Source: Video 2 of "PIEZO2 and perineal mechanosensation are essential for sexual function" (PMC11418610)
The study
The authors use behavioural tests, nerve tracing and live calcium imaging in mice, together with clinical evaluation of people, to ask how touch to the perineum (the region from anus to genitals) is detected and what part the mechanically gated ion channel PIEZO2 plays.

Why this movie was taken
It is an example of their sacral ganglion imaging preparation in an anaesthetised control male mouse. Sensory neurons express the calcium sensor GCaMP6f (greyscale, brighter when calcium rises). There are five columns, one per stimulus. The small upper panel shows the perineal skin being stimulated; the tall lower panel shows the sacral ganglion at the same time. An early part is labelled Airpuff, Vibration (50, 75, 100, 125, 150 Hz), Brush, Pull and Pinch; a later part is labelled with von Frey filaments (calibrated bending forces) of 0.008, 0.04, 0.16, 0.6 and 1.4 g. Skin and ganglion views are synchronised and play in real time. No clock or scale bar is visible in the frames provided.

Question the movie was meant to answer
Which ganglion neurons, if any, change their calcium signal with each kind and strength of perineal stimulus, and when relative to the stimulus?

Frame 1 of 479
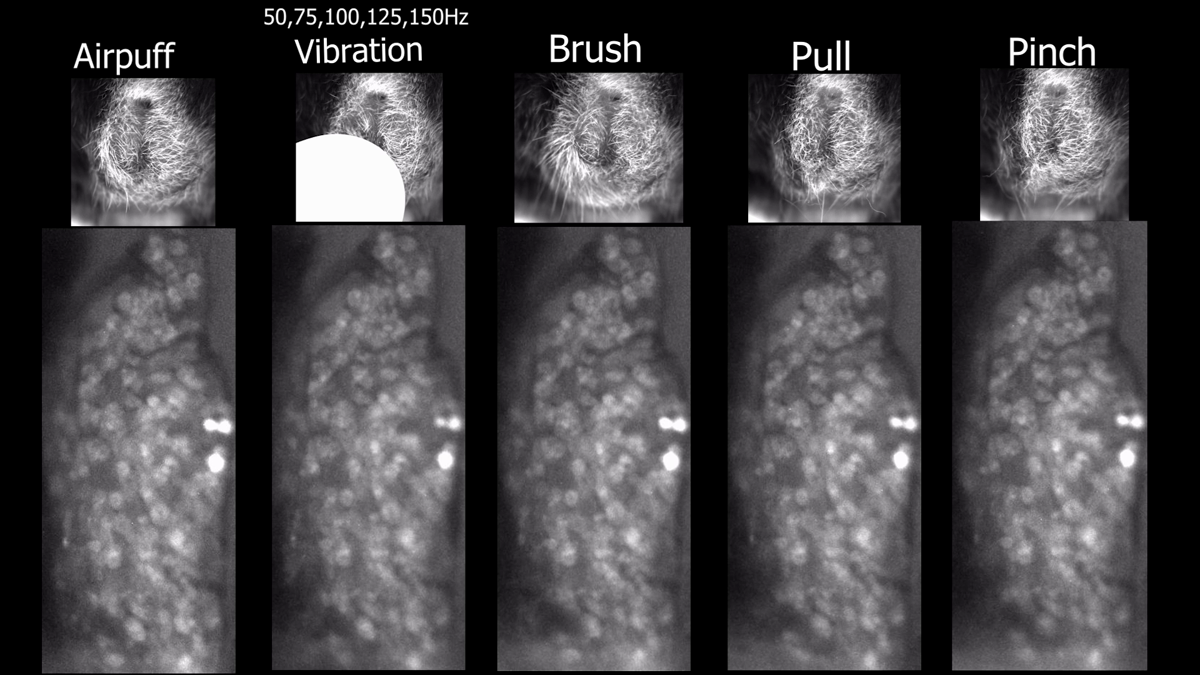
The sacral ganglion holds the cell bodies of sensory neurons, each sending one branch of its axon to the periphery and another to the spinal cord; some of them innervate the hairy perineal skin seen in the upper panels. From other work, skin deformation or hair deflection opens mechanically gated channels such as PIEZO2 in the sensory endings. The resulting spikes travel inward, and those invading the soma open voltage-gated calcium channels, so GCaMP6f brightens within a fraction of a second. A flash therefore reports firing that began in the skin. The experiment asks which neurons respond to moving air, vibration, brushing, pulling and pinching, and later to graded indentation.

At this moment the population looks near rest: dozens of packed somata glow dimly, some as rings because the sensor is largely kept out of the nucleus. The cell pattern is nearly the same in all five columns, so the same ganglion can be compared across stimuli. A few cells at one edge are intensely bright in every column, which argues against a stimulus-specific response; they are probably calcium-loaded, stressed or strongly expressing cells, or spontaneously active ones. A disc, probably the vibration probe, already covers part of the skin, yet that column shows no obvious extra recruitment. A single frame cannot exclude weak activity.

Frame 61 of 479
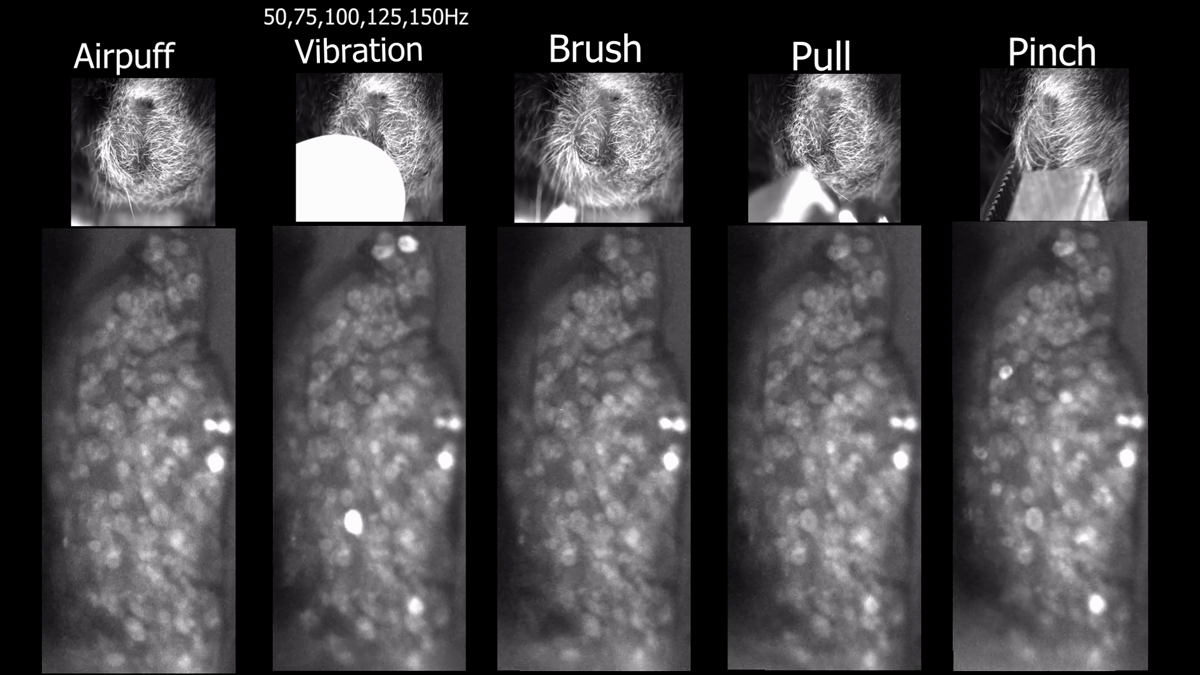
Sensory neurons fire as air, vibration and then pinch reach the perineum, in overlapping but different sets. The disc's edge blurs from about frame 43 to 62, so it is vibrating then, and within a few frames two tip cells, a large mid-ganglion soma and one lower down rise. One tip cell peaks early and fades while the disc is still vibrating, as the other keeps climbing and the large mid-ganglion cell stays bright, so some afferents probably adapt while others sustain firing. The frequency of this bout is not labelled.

A faint puff at about frame 57 makes a few mid-ganglion somata, including that vibration cell, flash for only a few frames, which suggests brief spiking as hairs move.

When forceps grip the skin, the shared lower cell brightens strongly and the large mid-ganglion cell and a tip cell more weakly, joined by several smaller somata, one a sharp ring. The shared cells are probably low-threshold touch afferents; the added ones may be less sensitive or have fields elsewhere. Pulling has begun to raise calcium in shared cells, while the brush has barely entered.

One small soma flashes in the airpuff and pull columns before any stimulus, so some firing is spontaneous. The constantly bright edge cells do not track touch.

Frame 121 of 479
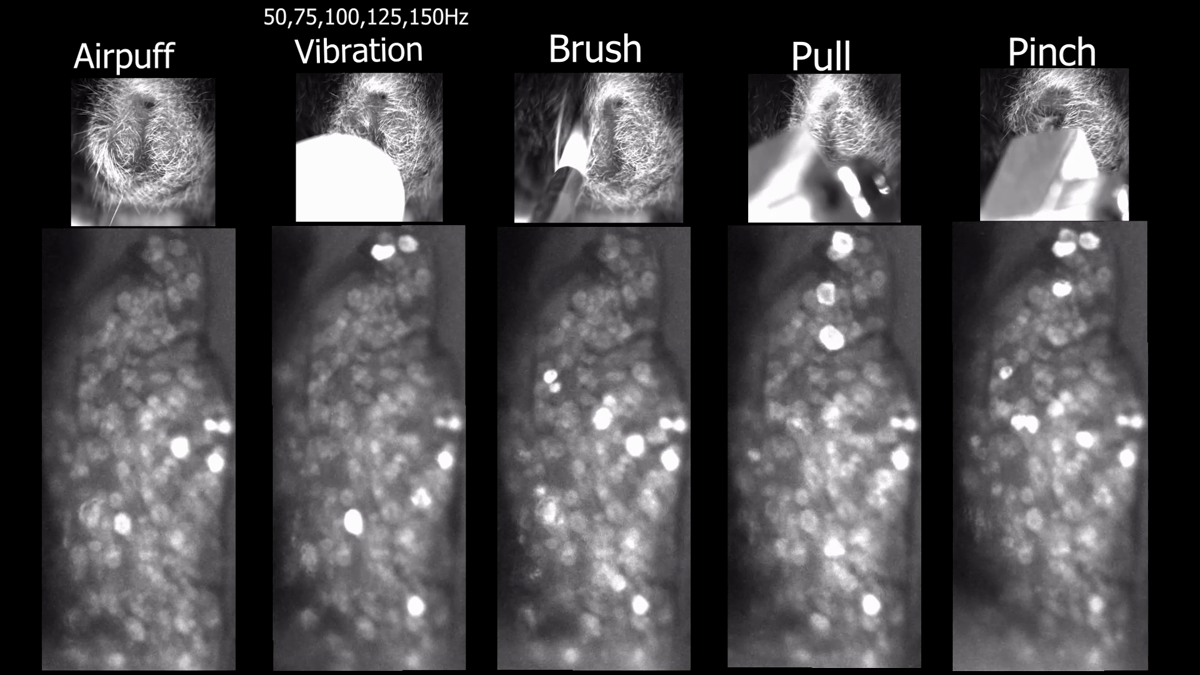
Sensory neurons now answer all five stimuli, in sets that depend on both the kind of touch and where it lands. Each stronger puff that parts the hair lights a group of mid-ganglion somata, including the large cell that vibration drives, so that cell is probably a sensitive hair or touch afferent. The disc vibrates again from about 79 to 98 and from 115 onward, and the vibration set goes dark and relights with it. The second bout, with the largest blur of the disc, adds several mid-ganglion cells, so recruitment depends on frequency, amplitude or both.

An early brush stroke recruits vibration-responsive cells; as the brush returns along one side, a different group fires, including an airpuff cell. This fits small receptive fields sampled in turn. Successive pulls likewise switch cells, and the strongest now recruits several upper somata that pinch had also activated.

Pinch recruits the most neurons, in repeated surges that partly fade between grips. The lower touch cell was already firing when, about six frames later, a tip cell and several upper somata flared together as the grip developed. That order suggests high-threshold afferents joining touch cells, although wider skin deformation could also contribute, and calcium alone cannot identify the channel.

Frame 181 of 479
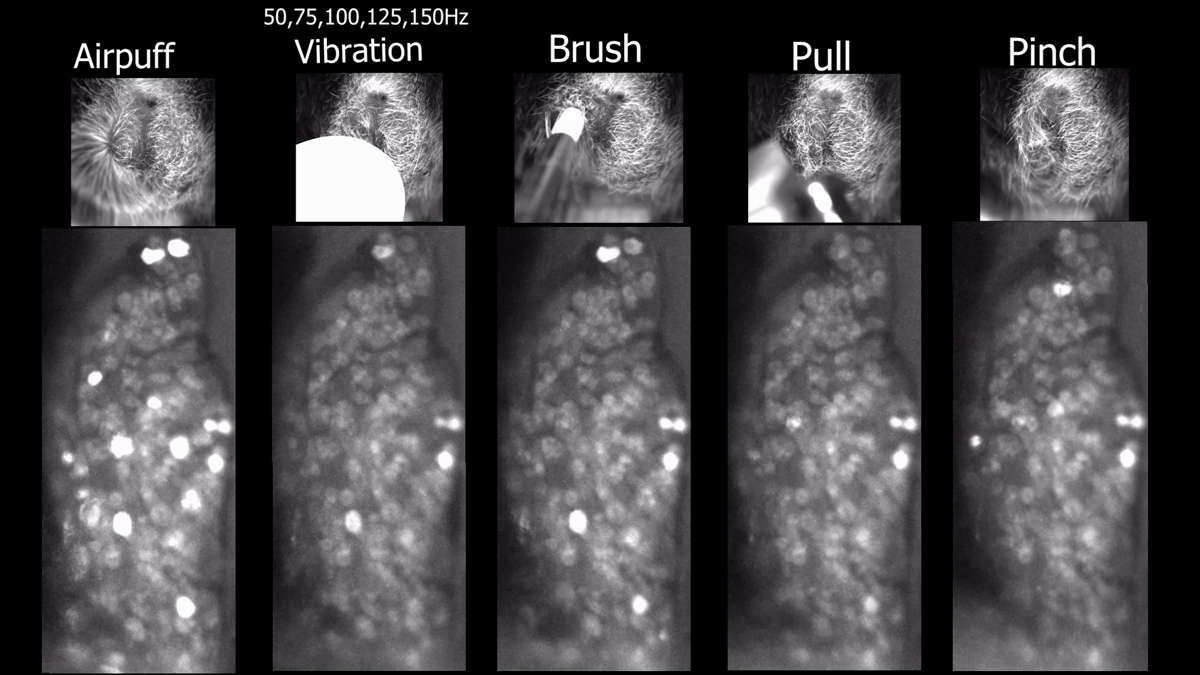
Gentle moving air now drives one of the broadest responses, so the number of active neurons does not simply follow stimulus force. As a sustained puff parts the hair, several mid-ganglion somata and a tip cell fire and stay bright. When the parting spreads into a radial whorl, the second tip cell and an upper cell join while one large ring-like soma dims. The active set includes all the vibration-responsive cells, strengthening their identity as sensitive touch or hair afferents. Air probably bends many hairs across neighbouring receptive fields.

The disc's third bout ends at about 134, and a fourth runs from about 151 to 170. This fourth bout re-excites fewer cells: one tip cell and the lower cell relight and then fade, while the large mid-ganglion cell stays bright. Several cells driven by the second and third bouts stay nearly dark, so they may prefer other frequencies or larger movements, or may have adapted.

A new brush stroke engages much of the vibration set, and successive pulls switch from upper somata to a tip cell, then a mid-ganglion trio, before near silence.

Pinch recruitment surges once more near frame 130, then collapses after the forceps leave at about 145, so most of these neurons need ongoing deformation. One upper and one small edge soma stay bright, perhaps through afterdischarge, slow calcium clearance or spontaneous firing.

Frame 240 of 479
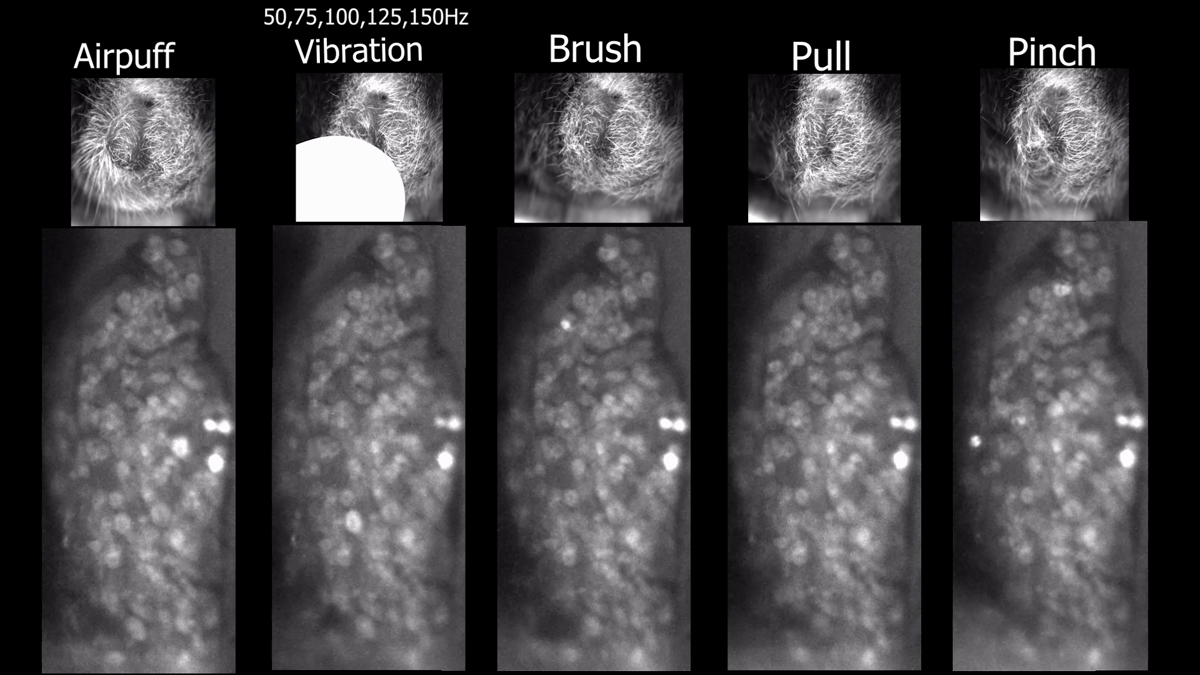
The ganglion falls back toward rest as stimulation ends, after one last strong response to stretch. The pull neurons are nearly silent until the forceps draw the hairy skin taut, when a tip cell, several upper somata and a mid-ganglion group flare together. Once the forceps release, only one upper soma and a few others remain weakly bright, and these soon fade. Most of these afferents therefore seem to need ongoing tension.

Recovery elsewhere is uneven. As the hair whorl relaxes, the airpuff ensemble drops out cell by cell, leaving one mid-ganglion soma glowing. Some hairs still look swept aside, so residual deflection could be driving it.

The disc vibrates a fifth time, from about 187 to 206. One tip cell flashes at the start and again near the end, as a rapidly adapting afferent might, while a small soma builds up more slowly. The large vibration cell stays at the display's ceiling and dims only well after the disc stops, so its calcium outlasts the stimulus.

A final brush stroke lights a small upper soma, which brightens further as the brush withdraws and outlasts the touch cells. Like the two lingering pinch cells, one dimming slowly and the other little changed, it probably reflects afterdischarge or slow calcium clearance; spontaneous firing is possible.

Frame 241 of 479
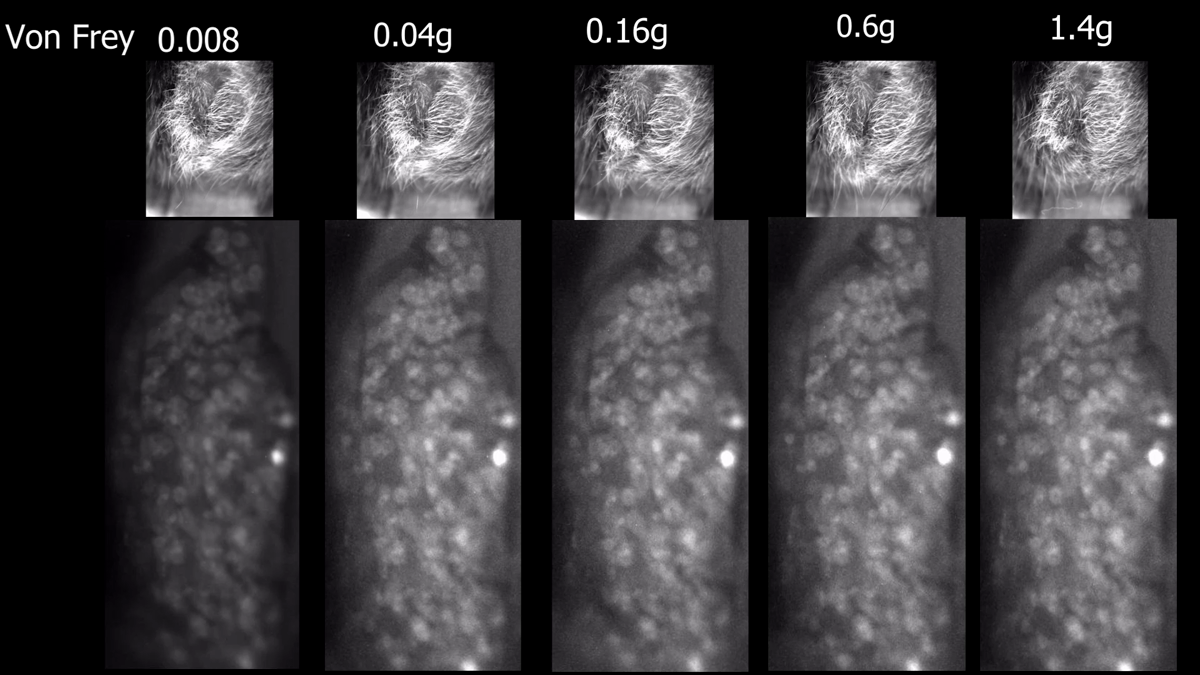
The recording cuts to a new set of trials, so the abrupt loss of the airpuff, vibration, brush and pinch signals is not a decay the neurons underwent. The sensory neurons now sit near rest in all five columns, with no soma clearly flaring. Their arrangement matches the earlier one closely, so this is probably the same ganglion, and touch cells can be followed into this test.

Each von Frey filament buckles at a set force, so this series asks how hard the skin must be pressed before each afferent fires. No filament is clearly in contact with the hairy skin yet, which fits the quiet somata. The dimmer 0.008 g column is dim throughout, including the background, so it probably reflects imaging settings rather than lower calcium; a response there must be judged against that column's own resting level.

One edge soma stays intensely bright, but the neighbouring pair is weaker; changed focus or slow calcium change could explain this.

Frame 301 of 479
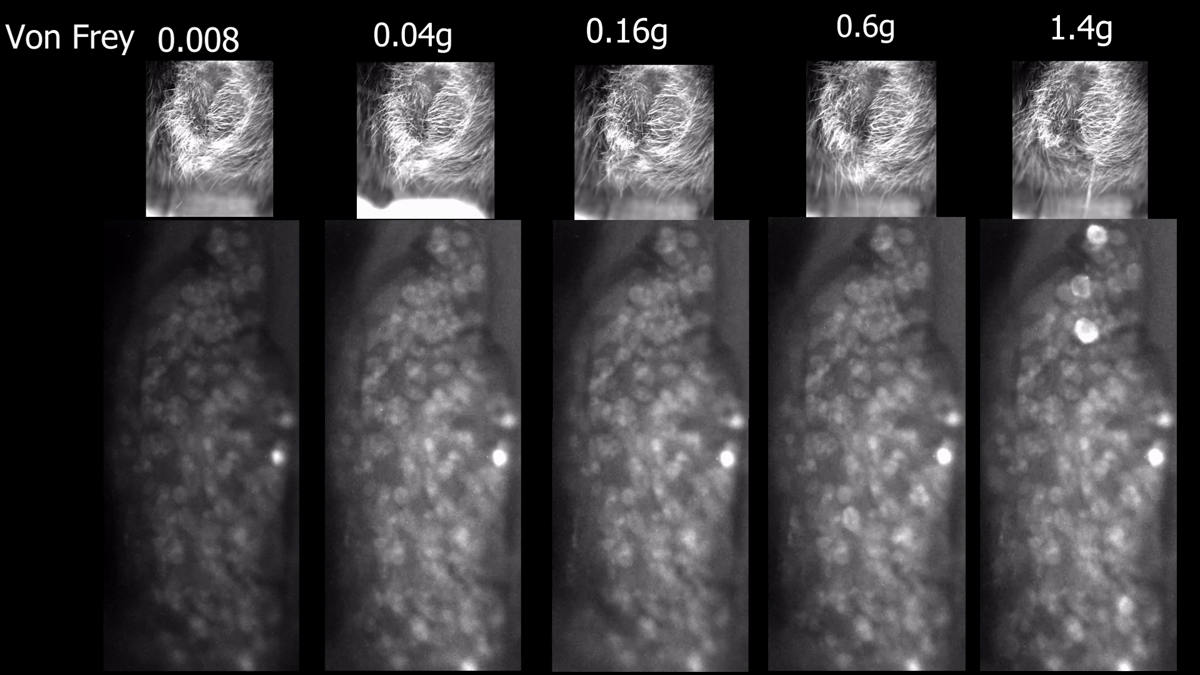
Sensory neurons now fire to punctate force, most clearly under the 1.4 g filament. That filament's tip hovers over the hair for about 30 frames without moving the skin, and the ganglion stays quiet. At frame 298 the skin is suddenly pushed aside, and a tip cell and a very bright upper soma flare in that same frame, joined by a weaker cell far down the ganglion and then by an upper ring-like cell. The earlier silence therefore most likely means that the filament was not yet pressing: these cells answer deformation, not the filament's presence. Such a small active set is what local indentation should produce, unlike the broad hair deflection by air.

With 0.6 g, hair at the skin's edge moves at almost the same time, and two lower somata brighten modestly with a weak rise in another tip cell, probably because the filament is touching a different area.

Touch neurons in the three lighter columns remain near rest. Bright objects, probably the filament holder or a hand, enter the 0.008 and 0.04 g views, but contact is not clear, so this silence does not yet show a force threshold. A small edge soma flickers weakly in some of these columns without visible contact, which is probably spontaneous firing.

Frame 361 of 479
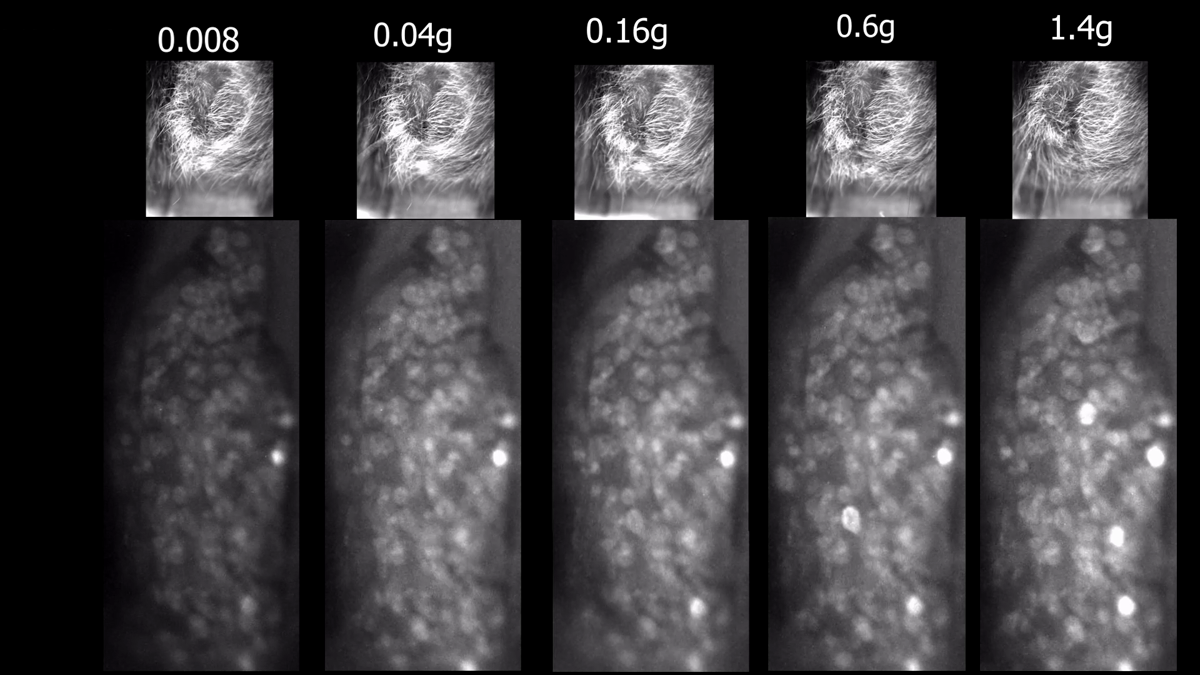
Afferents now respond to progressively lighter filaments, and recruitment grows with force while still depending on where the filament lands. One soma low in the ganglion brightens repeatedly at 0.6 and 1.4 g, flares at 0.16 g, flares strongly at 0.04 g near frame 328, and flares twice at 0.008 g near 348 and 360. The 0.008 g flashes look faint only because that column is dim: the second is nearly a doubling of the cell's resting signal, while nearby somata do not change. It is therefore probably a very low-threshold touch afferent, although contact is hard to see at this force. At 0.04 g a mid-ganglion soma also flares just before the lower cell, so at least two afferents answer this light force.

At 0.16 g a tip cell, the upper soma that was very bright at 1.4 g and a mid-ganglion group light weakly in turn. The same upper soma flares at 0.6 g, so its threshold is below 1.4 g, and the ring-like cell next to it, which fires repeatedly at 1.4 g, glows weakly at 0.6 g. Under 1.4 g, active cells change as the filament moves, from upper somata to a mid-ganglion and lower trio, which fits small receptive fields. Most flares fade between contacts.

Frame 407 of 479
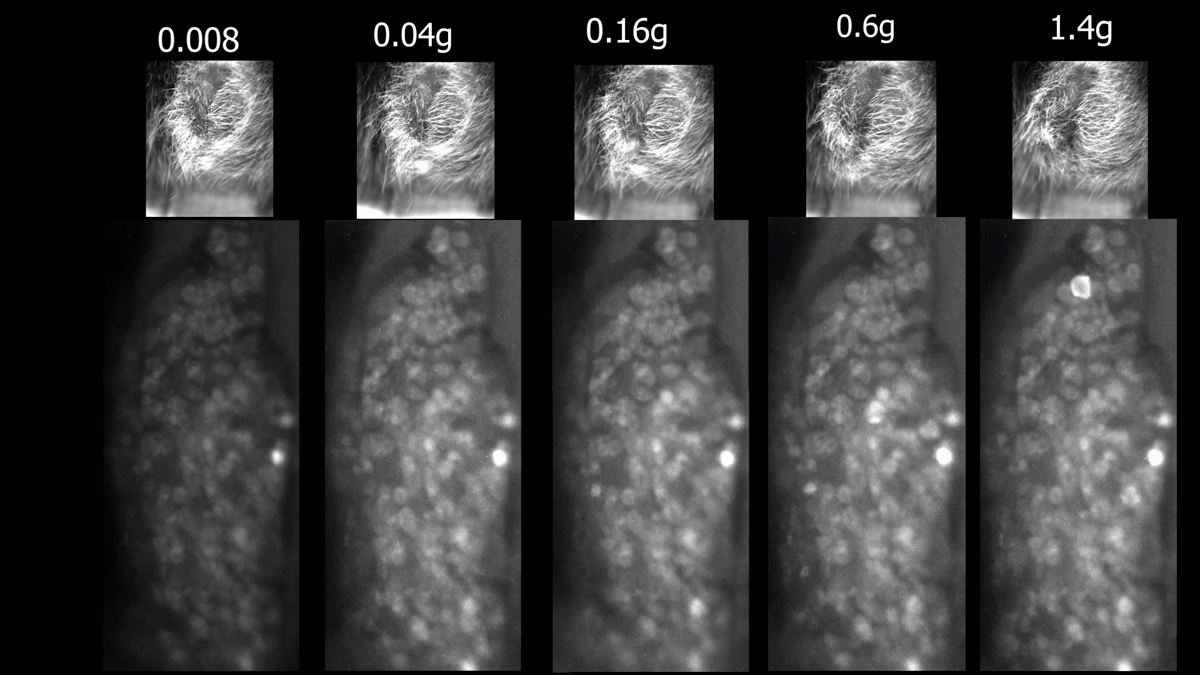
Light filaments keep driving touch afferents. At 0.04 g a small mid-ganglion soma and the low-threshold lower cell flare together, the lower cell flares again, and as it fades a tip cell brightens modestly. At 0.008 g the filament first stands over the hair at the skin's edge with no response. Near frames 390 to 396, with a thin line again crossing that hair, the lower cell nearly doubles its resting signal and then fades. So even this force can excite it, and whether it does probably depends on where and how firmly the filament touches.

Heavier filaments drive larger signals in some shared cells, but in turn: at 0.6 g a tip cell, then the upper soma very strongly, the tip cell again, and finally a mid-ganglion group. At 1.4 g tip and lower cells give way to that same upper soma. It then goes dark, and a ring-like neighbour fires with only weaker companions. This ring-like cell stays dark at lighter forces here and had glowed only weakly at 0.6 g, so it may have a higher threshold or a field the lighter filaments barely sampled.

